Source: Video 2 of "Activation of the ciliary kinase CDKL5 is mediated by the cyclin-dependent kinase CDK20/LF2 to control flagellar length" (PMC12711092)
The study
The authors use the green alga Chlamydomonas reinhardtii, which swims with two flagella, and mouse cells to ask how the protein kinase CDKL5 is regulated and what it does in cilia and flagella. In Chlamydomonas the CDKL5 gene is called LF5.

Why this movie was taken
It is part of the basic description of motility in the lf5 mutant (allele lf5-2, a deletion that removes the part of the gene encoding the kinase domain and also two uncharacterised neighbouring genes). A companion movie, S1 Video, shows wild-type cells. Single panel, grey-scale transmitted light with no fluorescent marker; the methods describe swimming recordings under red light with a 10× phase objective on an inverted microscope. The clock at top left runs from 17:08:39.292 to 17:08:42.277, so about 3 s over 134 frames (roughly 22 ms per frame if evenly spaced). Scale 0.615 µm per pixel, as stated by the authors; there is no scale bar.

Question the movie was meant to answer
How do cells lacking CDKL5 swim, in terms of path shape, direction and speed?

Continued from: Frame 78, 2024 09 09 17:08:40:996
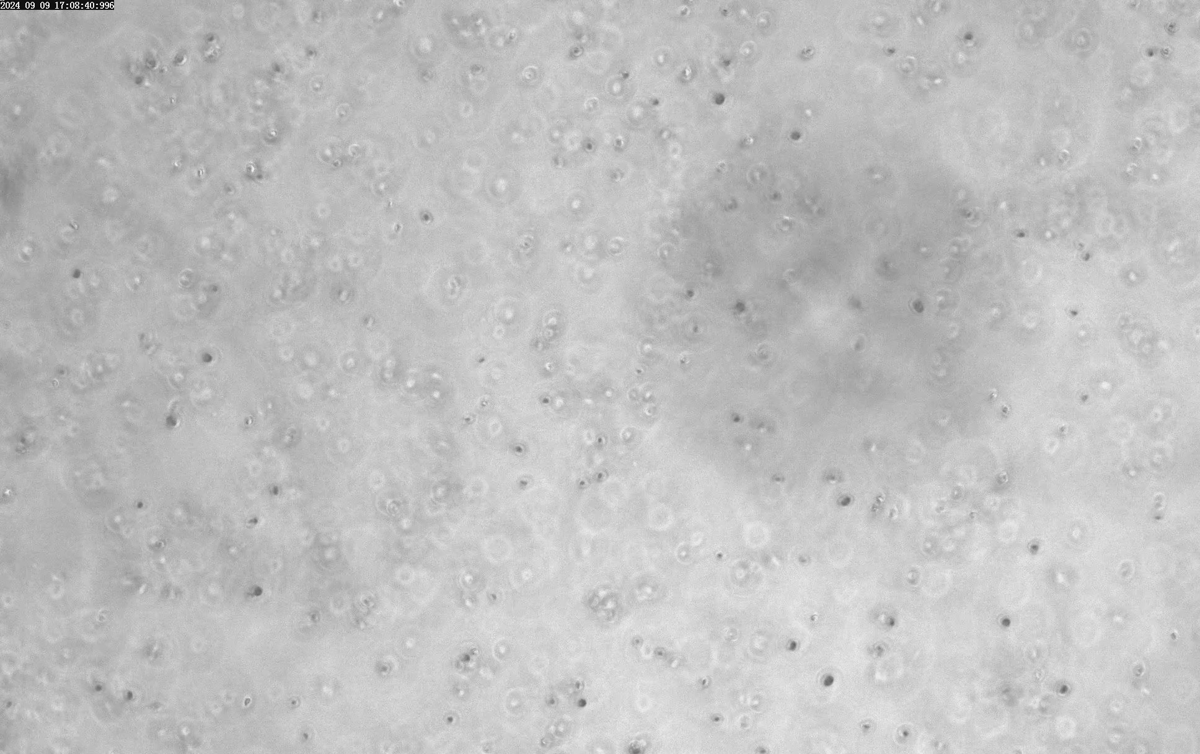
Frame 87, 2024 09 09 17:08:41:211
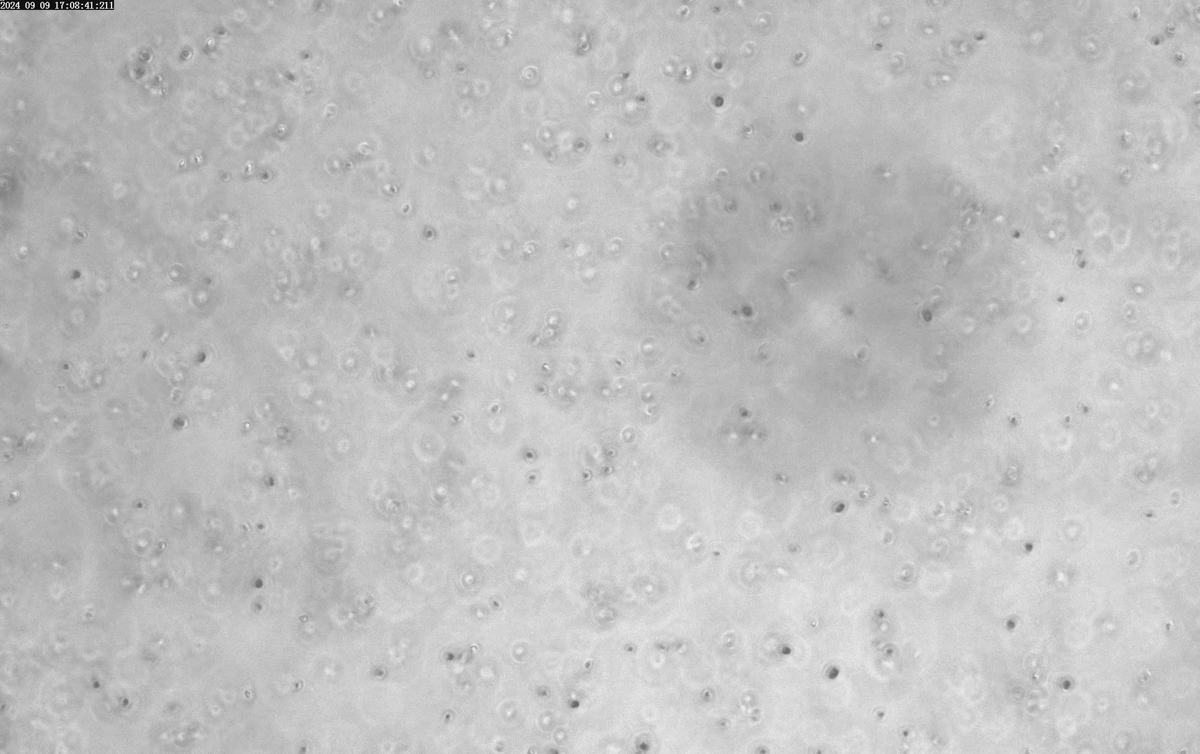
The lf5-2 cells keep up their slow thrust, and some are now clearly swimming in circles rather than advancing. One dark cell has just brought its heading round through a full turn, tracing a loop about 10 µm across, one body length, in roughly a second. A wide helix viewed nearly end-on, or a persistent imbalance between the two flagella, would draw such a loop; a single wall of focus cannot tell these apart. Other cells follow wavy or nearly straight paths.

Tracked cells move about 9 µm in 0.21 s (mostly 4-14 µm, median about 44 µm/s) toward different sides, and their headings cancel. Two larger dark neighbours travel in nearly opposite directions by about 8 and 10 µm, so the flagella must account for most of the travel.

A tight, blurred cluster of several cells hardly shifts while single cells pass nearby. It may be daughters still held in the mother wall or cells stuck together, whose flagella would be confined or pull against one another, although cells merely overlapping at different depths could look similar. Such a group should not be counted as slow swimmers.

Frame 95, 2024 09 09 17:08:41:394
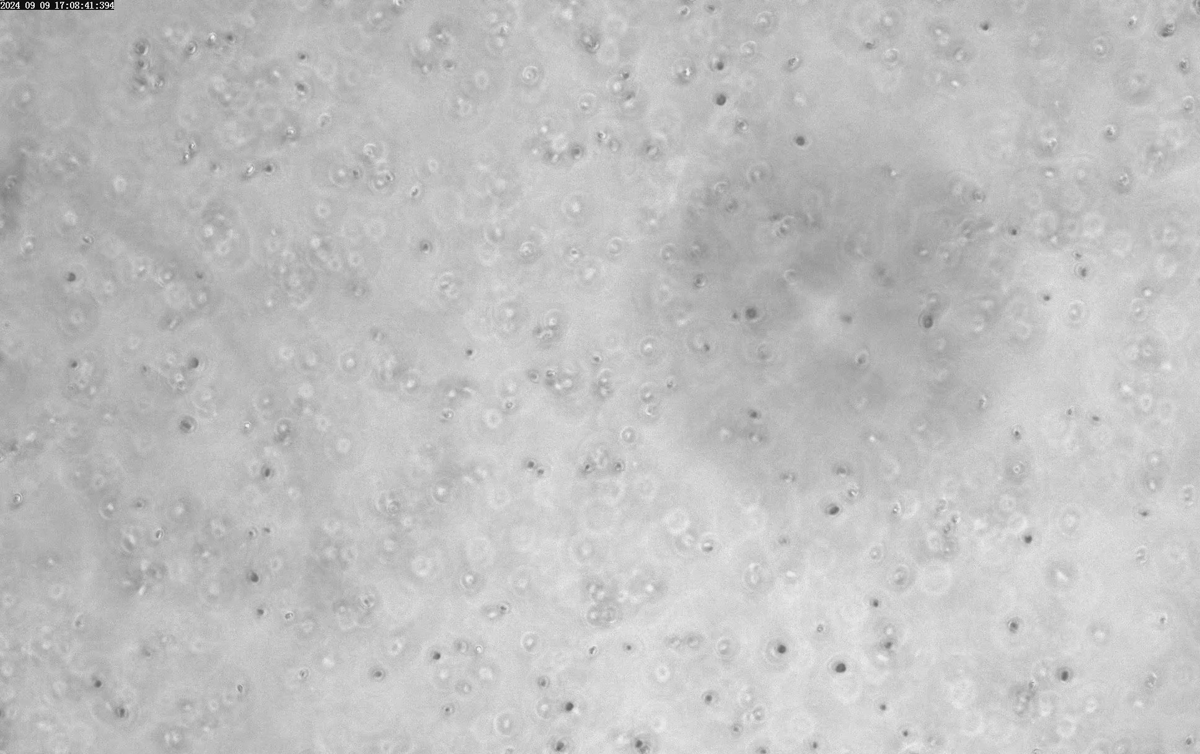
The lf5-2 cells keep swimming slowly, and their flagella bring some neighbours together while driving others apart. Two dark cells close their gap from about 23 to 12 µm, roughly one body length. They start to slip past each other, their line of centres swinging round without a stop or recoil. Two larger cells separate from about 53 to 63 µm. Tracked cells cover about 8 µm in 0.18 s (median about 43 µm/s, mostly 19-73 µm/s), with mixed headings that leave little room for drift. Looping continues in several cells; one has by now turned through about three full circles in 2.1 s while still gaining ground, so its path is a looped wave, as a broad helix would look in projection.

The blurred cluster stays put, which makes a chance overlap of free swimmers less likely than cells held together.

Earlier notes called this travel forward, but with flagella unresolved no cell's anterior end can be identified. Sustained travel shows only that the stroke direction is kept; the forward breaststroke is likely because wild-type backward swimming is usually brief.

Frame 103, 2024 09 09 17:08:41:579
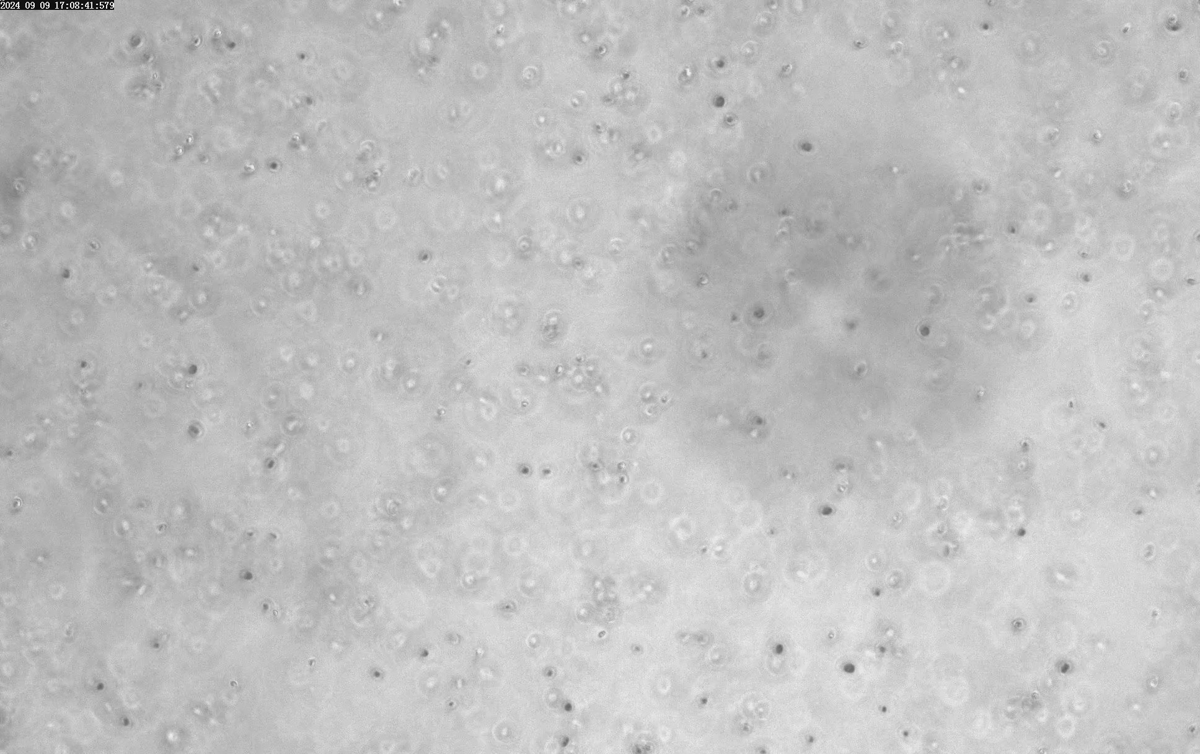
The lf5-2 cells keep their slow propulsion, and a near meeting leaves two of them swimming on. The two dark cells that had closed to about 12 µm now draw apart to about 22 µm, each moving about 8 µm to opposite sides without a visible stop. With their line of centres already turning, this looks more like passing than rebound. *Chlamydomonas* flagella are normally 10-12 µm long, so at the same depth the two cells should have been within flagellar reach. They were probably at slightly different depths, or any contact was too weak to trigger a calcium-driven backward response.

The two larger cells continue separating, from about 63 to 74 µm, mostly because one moves about 8 µm while the other barely does. That near-stop is not new: the same cell slowed almost to rest about 0.9 s and 1.6 s earlier, each time at a side-to-side extreme of its wavy path. It is therefore probably rounding a turn of a helix, heading partly along the line of sight, rather than losing thrust. Other tracked cells gain about 8 µm in 0.185 s (median about 44 µm/s) in mixed directions.

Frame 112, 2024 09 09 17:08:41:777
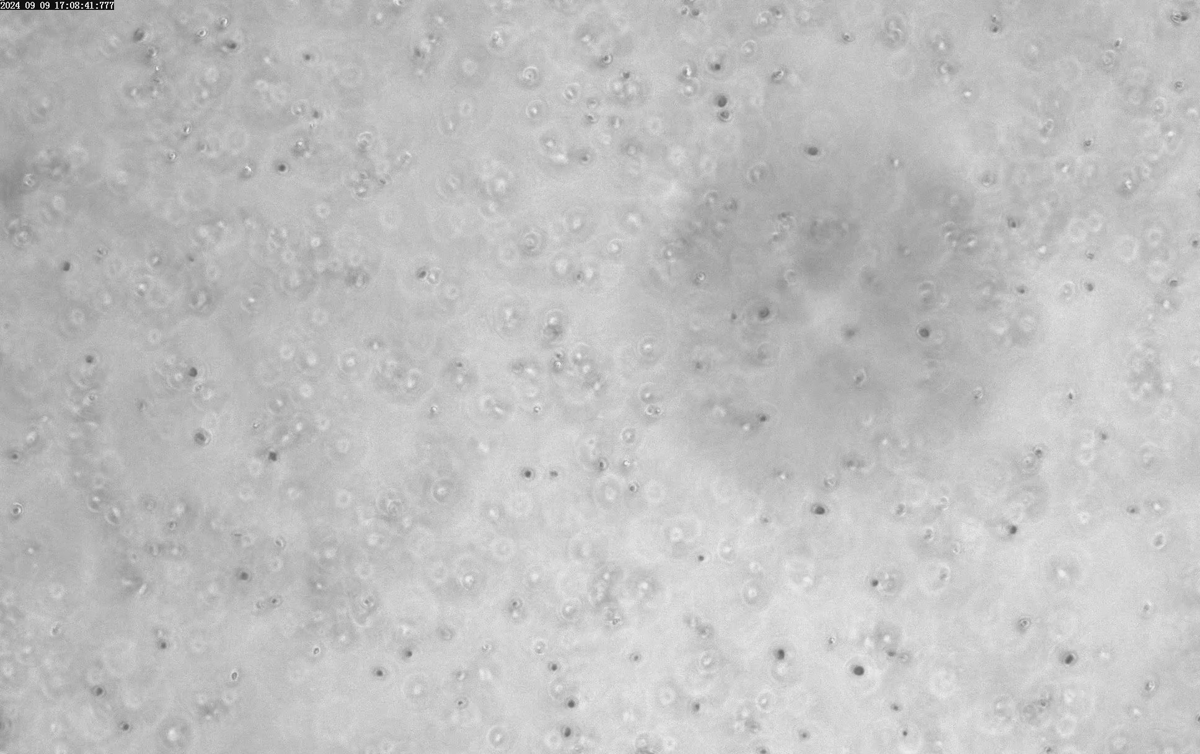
The lf5-2 cells keep up slow propulsion, and the close pair that had just passed shows the same swinging course as others. They now travel the same way, about 7.5 and 5 µm, and their gap grows only from about 22 to 26 µm. One of them has reversed its sideways motion since the last interval, so it does not hold a fixed course. Both have reached a side-to-side extreme of their wavy tracks, so a helical swing is the likeliest cause; a change in flagellar balance could also do it.

The two larger cells still separate, from about 74 to 81 µm. The one that barely moved now picks up to over 30 µm/s after rounding its turn, so its flagella were probably working throughout. Tracked cells gain about 8 µm in 0.2 s (mostly 3-13 µm, median about 42 µm/s). One in ten ends the interval more than 90° off its starting direction, as looping cells would. The headings of nearly 180 cells show no common bias, so drift is at most weak.

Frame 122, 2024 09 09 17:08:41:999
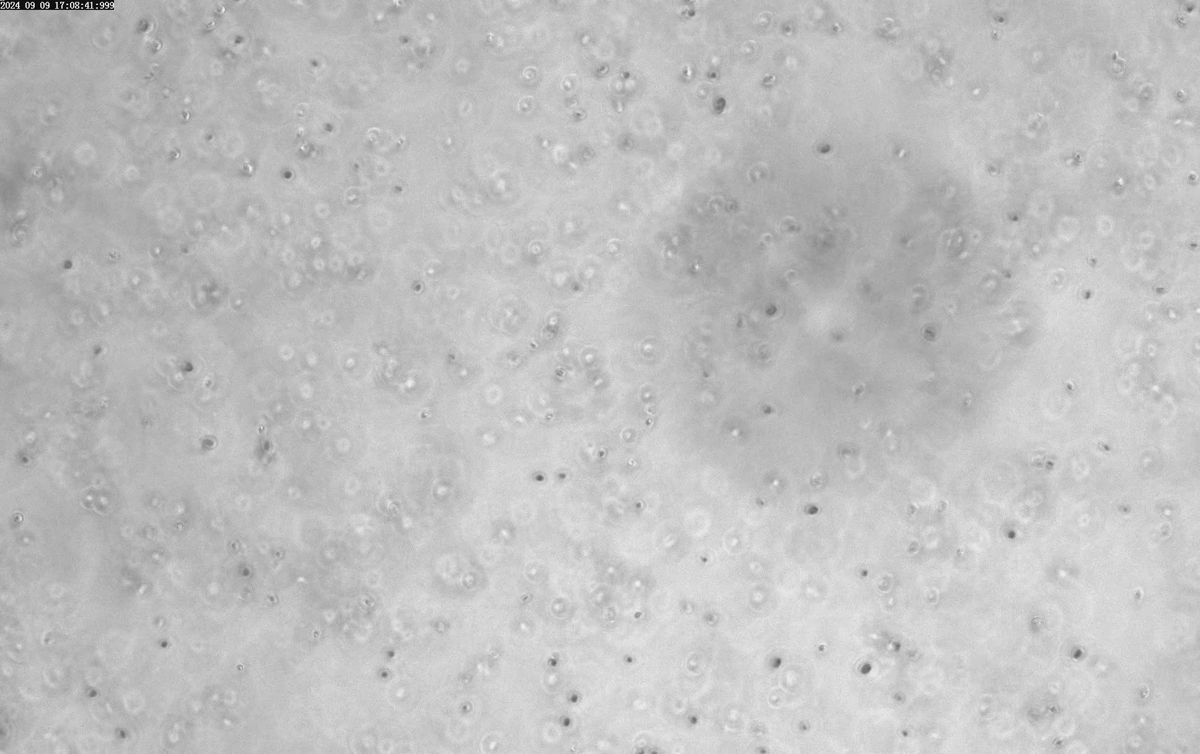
The lf5-2 cells keep up their slow propulsion, and two pairs come together for different reasons. In the close pair travelling the same way, the trailing cell covers about 11.5 µm and the leader 7 µm, so their gap shrinks from about 26 to 23 µm. Shared drift alone would have kept that gap fixed. Elsewhere a swimming cell moves up to the prominent, nearly motionless dark cell, closing from about 14 µm until their outlines merge. The motionless cell does not shift as this happens and the swimmer does not recoil, so they may be at different depths.

The two larger cells continue separating, from about 81 to 90 µm, now with both moving 8-10 µm, which supports working flagella in the one that had paused. Tracked cells gain about 10 µm in 0.22 s (mostly 4-14 µm, median about 44 µm/s), with no common direction and about one in ten turning by more than 90°. One moving cell loses its dark, sharp outline, probably by swimming or tilting out of focus.

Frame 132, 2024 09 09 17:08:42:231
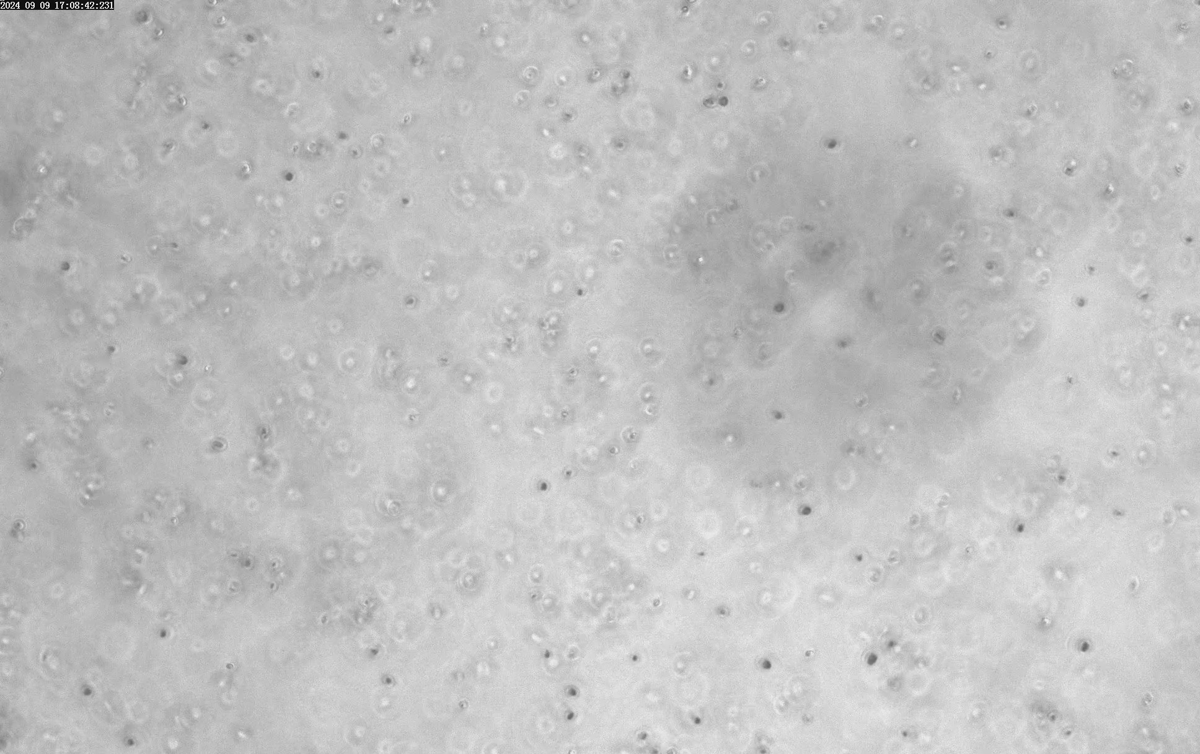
The lf5-2 cells keep their slow propulsion, and the swimmer that merged with the nearly motionless cell comes out again. For a moment the two outlines coincide as if there were one cell, then the swimmer emerges on another side and ends about 14-15 µm away, leaving the motionless cell where it was. Complete overlap means it passed above or below, so this was probably not a collision.

The two larger cells both move about 9 µm in nearly opposite directions, and their gap grows from about 90 to 104 µm. Each is clearly generating thrust. The close pair that had been travelling the same way now diverges, from about 23 to 28 µm, as one veers sideways again. Both cells of this pair have been weaving from side to side about once every 0.8-1 s, which is what a helical path looks like in projection.

Tracked cells gain about 9 µm in 0.23 s (mostly 5-14 µm, median about 40 µm/s), with headings that cancel out. About one in ten turns by more than 90°, including cells that keep circling.

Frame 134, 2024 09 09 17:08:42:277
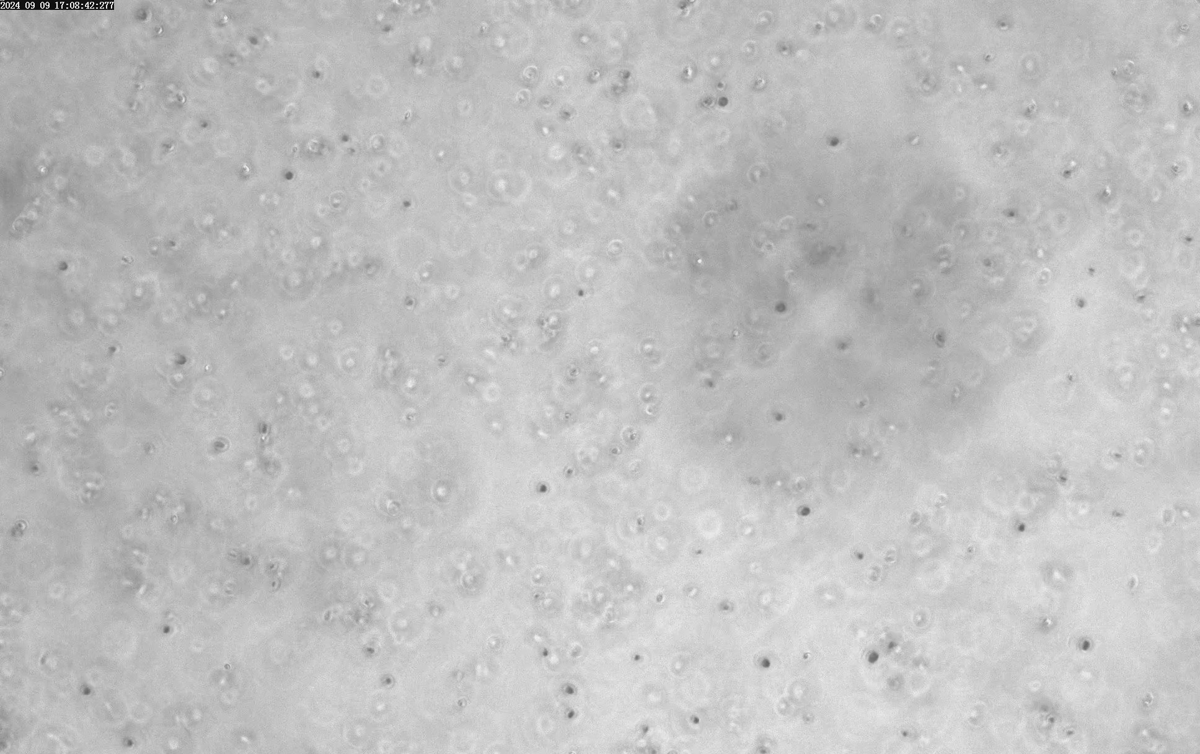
The lf5-2 cells keep their slow propulsion to the end of the recording. In 46 ms, only two or three beats at the normal rate, tracked cells gain about 1 µm (up to 2 µm) in mixed directions, too short a step to read speed from. The blurred cluster stays put.

Overall, loss of LF5 and its two neighbours leaves flagella that still generate sustained propulsion, but the cells swim slowly and poorly straight. Over the whole 3 s, cells travel along their paths at about 40 µm/s and advance about 35 µm in a second, against about 100 µm/s for wild-type cells followed in the same way. Pale, out-of-focus cells give similar values, so a large fast group is unlikely to have been missed. Many tracks weave from side to side with a period near 0.8-0.9 s, and about a quarter of the long ones close at least part of a loop, which fits a wide, short-pitched helix seen in projection. Rolling thus persists, while advance per turn is small. There is no collective direction. Flagellar length, waveform and beat rate are not visible here, so the cause of the weak, curved swimming stays open.

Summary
*Chlamydomonas* swims because dyneins bend two flagella against a viscous fluid. A cell stops almost at once when beating stops, so continued travel reports continuing thrust. The lf5-2 cells produced that thrust throughout the recording (17:08:39.292 to 17:08:42.277), but slowly and along crooked paths. In every interval, tracked cells moved about one body length (8-10 µm) in 0.2 s, near 40-45 µm/s, with headings that cancelled out. About one in ten turned by more than 90° in each 0.2 s step. Some cells wove from side to side, some made cusps or closed loops about a body length across, and some ran nearly straight. Neighbours separated, converged or passed without clear recoil; from 41.211 to 42.231 two larger cells drew apart from about 53 to 104 µm. Near 42.0 a swimmer passed directly over or under a nearly motionless cell. Flagella were not resolved. Distances use about 1.6 times the stated scale, because the frames appear reduced; this gives wild-type cells their usual speed.

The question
Path shape: many lf5-2 cells follow wide, short-pitched helices or loops. Over one second the advance is about 0.84 of the path travelled, against 0.99 in the wild-type movie. The swing repeats about every 0.85 s (wild type 0.7 s), but each turn gains only about 30 µm against 73 µm. Speed: about 41 µm/s along the path, against 97 µm/s in wild type, with little overlap. Direction: there is no common heading. Polarity cannot be seen here; in three companion high-speed lf5 movies the flagella lead, so forward swimming is likely. The lf5-2 allele also lacks two other genes, so this movie alone does not assign the defect to LF5.

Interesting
Turning cells: a small force difference between the two flagella, added to a slightly non-planar stroke, bends the path into a helix in models of wild type (PMC7617974). In lf5-2 a larger imbalance, or slower advance with near-normal rolling, could widen and shorten it. I am confident of the path shape, not of the cause. Imaging both flagella in single cells while tracking them in three dimensions would test it.

Slow advance: flagella in the high-speed lf5 movies look long relative to the body, and their beat lasts more frames than wild type's. If the frame rates are equal, slower beating explains part of the loss. Frame rates and calibrated gain per beat are needed.

Apparent pauses: one larger cell nearly stopped about every 0.7-0.9 s (near 39.9, 40.6 and 41.5), each time at an extreme of its weaving path. This is probably helix geometry rather than failing thrust.

Stationary cells: many out-of-focus rings and a cluster keep their places, as rings do in the wild-type movie too, so this is not evidently a mutant trait. They may be attached, unhatched or without working flagella. One sharp, nearly motionless cell creeps at about 4 µm/s, so it is probably not glued down. Red light weakens flagellar adhesion in other work (PMC7759384), so comparing red with blue would help.

